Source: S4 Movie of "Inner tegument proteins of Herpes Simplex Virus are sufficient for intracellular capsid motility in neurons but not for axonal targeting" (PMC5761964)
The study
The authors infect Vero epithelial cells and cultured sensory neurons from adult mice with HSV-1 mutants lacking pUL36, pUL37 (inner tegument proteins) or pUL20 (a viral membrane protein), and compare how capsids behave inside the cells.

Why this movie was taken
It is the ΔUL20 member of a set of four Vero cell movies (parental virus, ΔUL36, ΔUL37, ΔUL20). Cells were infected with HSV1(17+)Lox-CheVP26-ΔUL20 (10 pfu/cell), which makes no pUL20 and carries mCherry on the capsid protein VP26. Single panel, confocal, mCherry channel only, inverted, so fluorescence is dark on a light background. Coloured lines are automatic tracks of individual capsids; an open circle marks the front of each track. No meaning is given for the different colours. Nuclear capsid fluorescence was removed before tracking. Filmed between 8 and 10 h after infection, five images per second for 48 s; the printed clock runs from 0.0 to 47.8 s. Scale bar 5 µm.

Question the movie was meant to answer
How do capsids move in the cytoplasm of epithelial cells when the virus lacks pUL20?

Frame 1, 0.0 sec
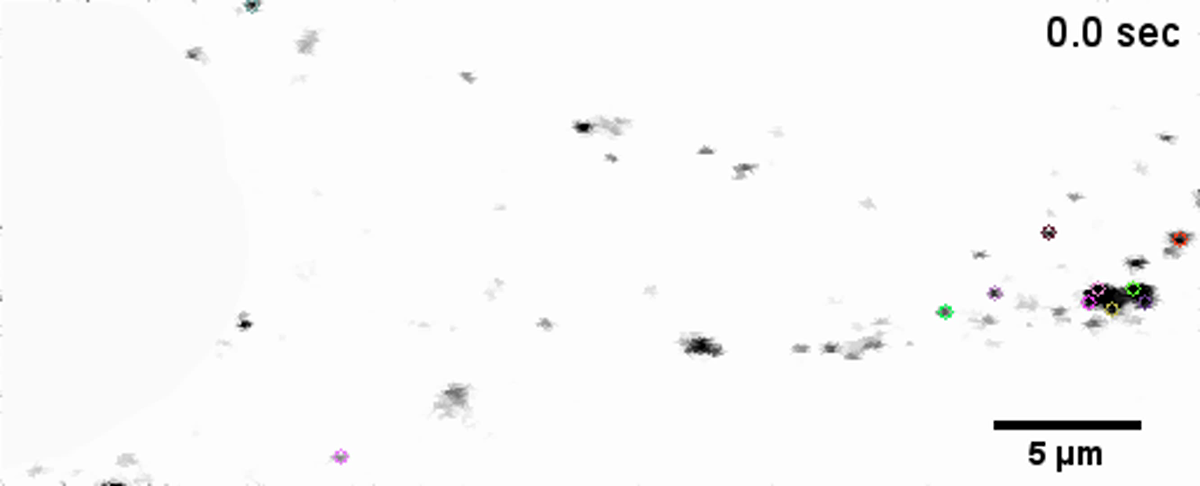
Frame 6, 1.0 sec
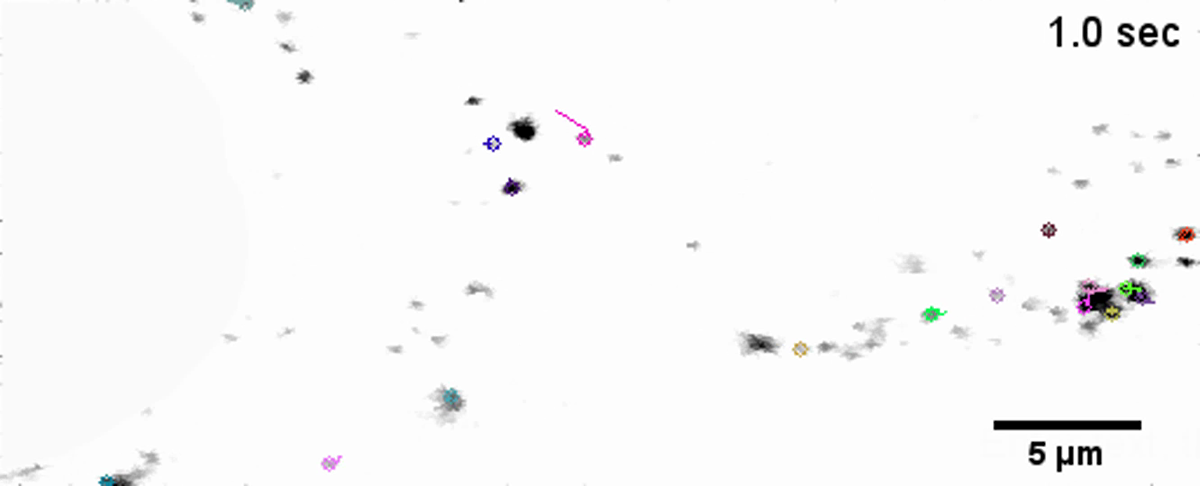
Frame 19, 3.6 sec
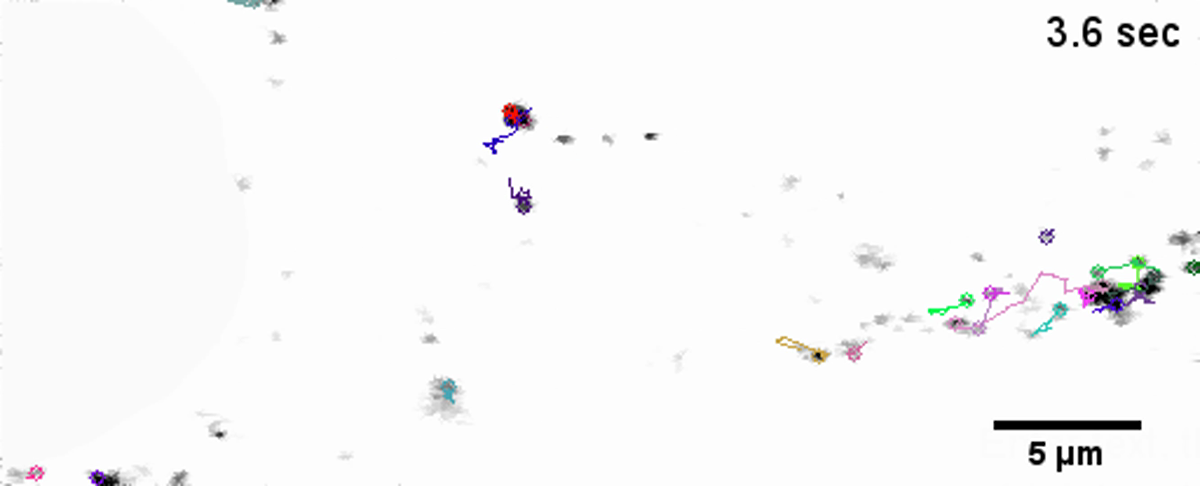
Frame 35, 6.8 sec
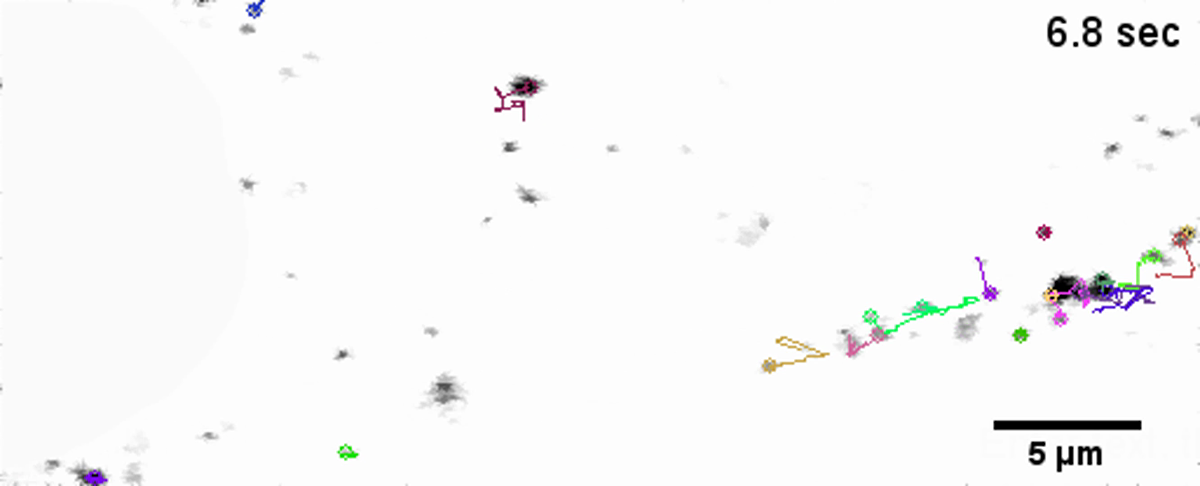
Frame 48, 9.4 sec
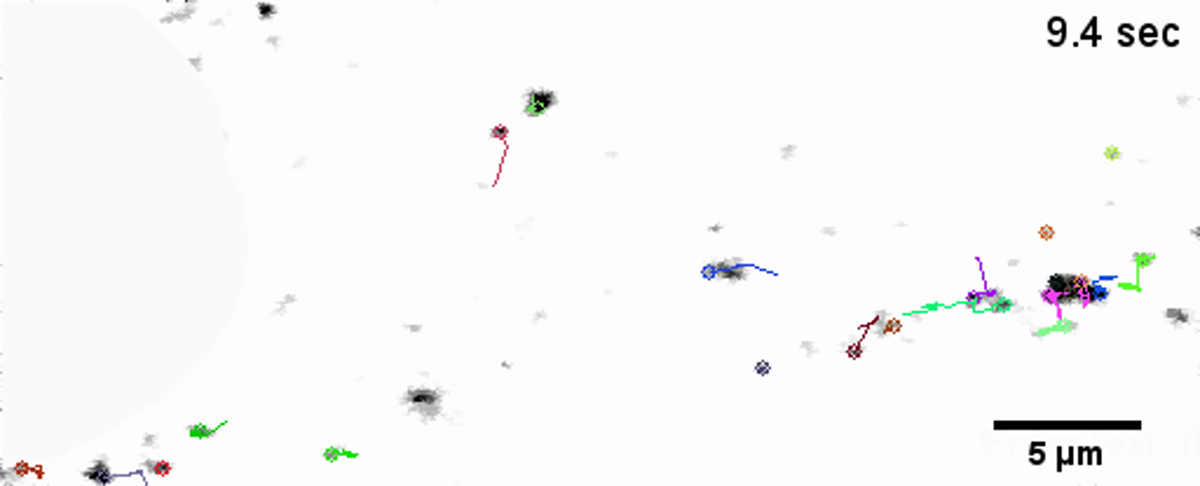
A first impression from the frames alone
Static linear array of capsid spots lying on the axis of active traffic. A row several micrometres long is present at 0.0 s and still there at 47.8 s, with several spots spaced about a micrometre apart late in the movie. Other capsids pass, join (about 12.4 s) or stop beside it (39.6 s). A straight row aligned with the transport route, rather than a compact clump, suggests capsids held along one filament or membrane tubule. It could be a stall on a stable microtubule, docking on an elongated endosome, Golgi or ER tubule, or capsids stuck at the membrane step for want of pUL20. Co-existence with fast traffic argues against a general motor defect or whole-cell drift. Turnover of individual spots is unresolved, so a stable site with exchanging capsids is as possible as fixed capsids.

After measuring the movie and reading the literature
Lasting row of capsids, but its members move
In one filmed cell, a line of herpes virus capsids that looks frozen is a lasting narrow strip in which capsids arrive, slide and pause, and the one cell filmed with the normal virus has a similar but stiller line, so the missing viral protein is not needed to make one.

What could not be tested comes first. There is one cell per virus, no tubulin or membrane label, and no photobleaching. What the row is made on remains inference.

The first reader saw a row of capsid spots standing still for the whole movie and suspected capsids held on a filament or membrane tubule, perhaps for want of pUL20. The row is real. The stillness belongs to the line more than to the capsids on it.

A strip about 6 um long and a few tenths of a micrometre wide carries four to six spots on average throughout, at nearly constant angle. Along it the spots rearrange: the pattern partly resembles itself after 5 to 10 s and not after about 20 s. Of four sites followed, one is founded by a capsid that slides inward and parks, one fills, one empties, and one stays occupied throughout but flares when a capsid arrives from the periphery. So some spots stay for tens of seconds, and local docking is not excluded.

The parental cell also has a row, longer and stiller. At matched length and equal spot brightness its pattern still correlates at 0.41-0.52 after 38 s, which shows that the test can recognise fixed spots. One parental cell is enough to show that a row does not require loss of pUL20; it cannot compare frequencies. Those parental spots might be particles on the surface, so the two rows may differ in kind. The single dUL36 and dUL37 cells, whose capsids the paper describes as only diffusing, show no comparable line. This fits a need for motor-competent capsids, without proving it.

Both rows lie on the border of the area where capsids are detected, and I infer the side of a tapering cell. Fast tracks near the dUL20 row usually share its axis (8 of 11), but many elsewhere do too (36 of 87), so alignment says little about the row itself.

The source paper plots the row in Fig 4Aiv without comment, says most tracks are confined or diffusing, and shows two capsids of this mutant among parallel filaments. S2 Fig confirms that pUL20 is absent but has no imaging. The nearest paper opened, PMC10883806, attributes peripheral gathering of HSV-1 to microtubule arrangement and illustrates a capsid pausing about 18 s.

I favour a lane of pausing and shuttling capsids, probably on microtubules (about 60%), over docking on a membrane tubule (about 22%). It is an ordinary case of known behaviour, and the stiller parental row is only a lead.

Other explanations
1. Docking on an elongated membrane (ER, Golgi, endosome tubule) with exchange: about 22%. For: site B is continuously occupied, brightens and fades; sites A and C hold for tens of seconds; almost half of cytoplasmic dUL20 capsids are membrane-associated in EM (46%). Against: capsids slide along the strip. Needs a membrane marker; cannot be excluded.
2. Arrest at envelopment for want of pUL20: about 6%. Against: 1 of 1 parental cell has a row, more static at matched length, and EM ratios cytosolic to wrapping are similar (54:46 without pUL20, 48:41 parental). A repaired virus was not filmed.
3. Surface-bound particles along the cell edge: about 5% for dUL20, since spots enter, slide and leave. Possible for the fixed parental spots (positional SD mostly 73-135 nm): released virions are later known to stay immobile on Vero cells, though extracellular infectivity is still low at 6-12 h in S2D Fig, and inoculum is another source. The two rows may thus differ in nature, weakening the parental comparison.
4. Artefact (drift, track circles, thresholds, chance line-up at a border): about 7%. No identical frames; coloured pixels were excluded and filled; the row is in raw frames; result holds at three scan thresholds. But strips were chosen by eye after seeing the data.

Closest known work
Nearest opened: PMC10883806 (passages): HSV-1 gathers at cell tips and adherent edges, attributed to microtubule arrangement; one illustrated MRC5 capsid is stationary about 18 s before exocytosis. Same: traffic toward peripheral clusters, pauses of tens of seconds. Differs: pUL20-positive virus, no standing row. 
PMC5761964 (source, opened): same movie, row plotted, not analysed. 
PMC11406995 (opened, passages): HSV-1 with Rab6 in Vero reaches peripheral clusters; released particles stay immobile on the surface. 
PMC3066548, PMC12937800, PMC2186317 (abstracts only, not opened): pUL37 needed for capsids to reach TGN; pauses of motor cargo as active states; pUL20/gK in envelopment.
Left as new: only the description, in one cell, of a line that outlasts the positions of its envelopment-blocked capsids.

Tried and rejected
Against my reading or dropped: (a) '69% of fast windows on axis' used overlapping windows; by separate tracks 8/11 near, 36/87 away, so not specific to the row. (b) Outward bias in parental: 13 of 17 tracks, dUL20 5 of 11; too few, dropped. (c) dUL36 line score 29% came from a clump at the bottom margin; 13% with margins excluded. (d) Cell outline from background failed. (e) Site B never empties, and A and C hold for tens of seconds. (f) Sub-windows of 1.5 um gave noisy long-lag correlations (-0.54 to 0.31), so no claim below row length. (g) First script ran out of memory. (h) Gain 2 hid faint spots. (i) Parental first fifth shows fewer spots (6.1 v 7.7-9.1), with a visible step in the kymograph near 6 s; cause unknown, and it lowers early persistence in parental, not dUL20. (j) The line scans left out the dense parental cluster (x>880) and the dUL20 periphery (x>1000); no equivalent areas were removed in the other two. Searches found no closer report of linear capsid rows.

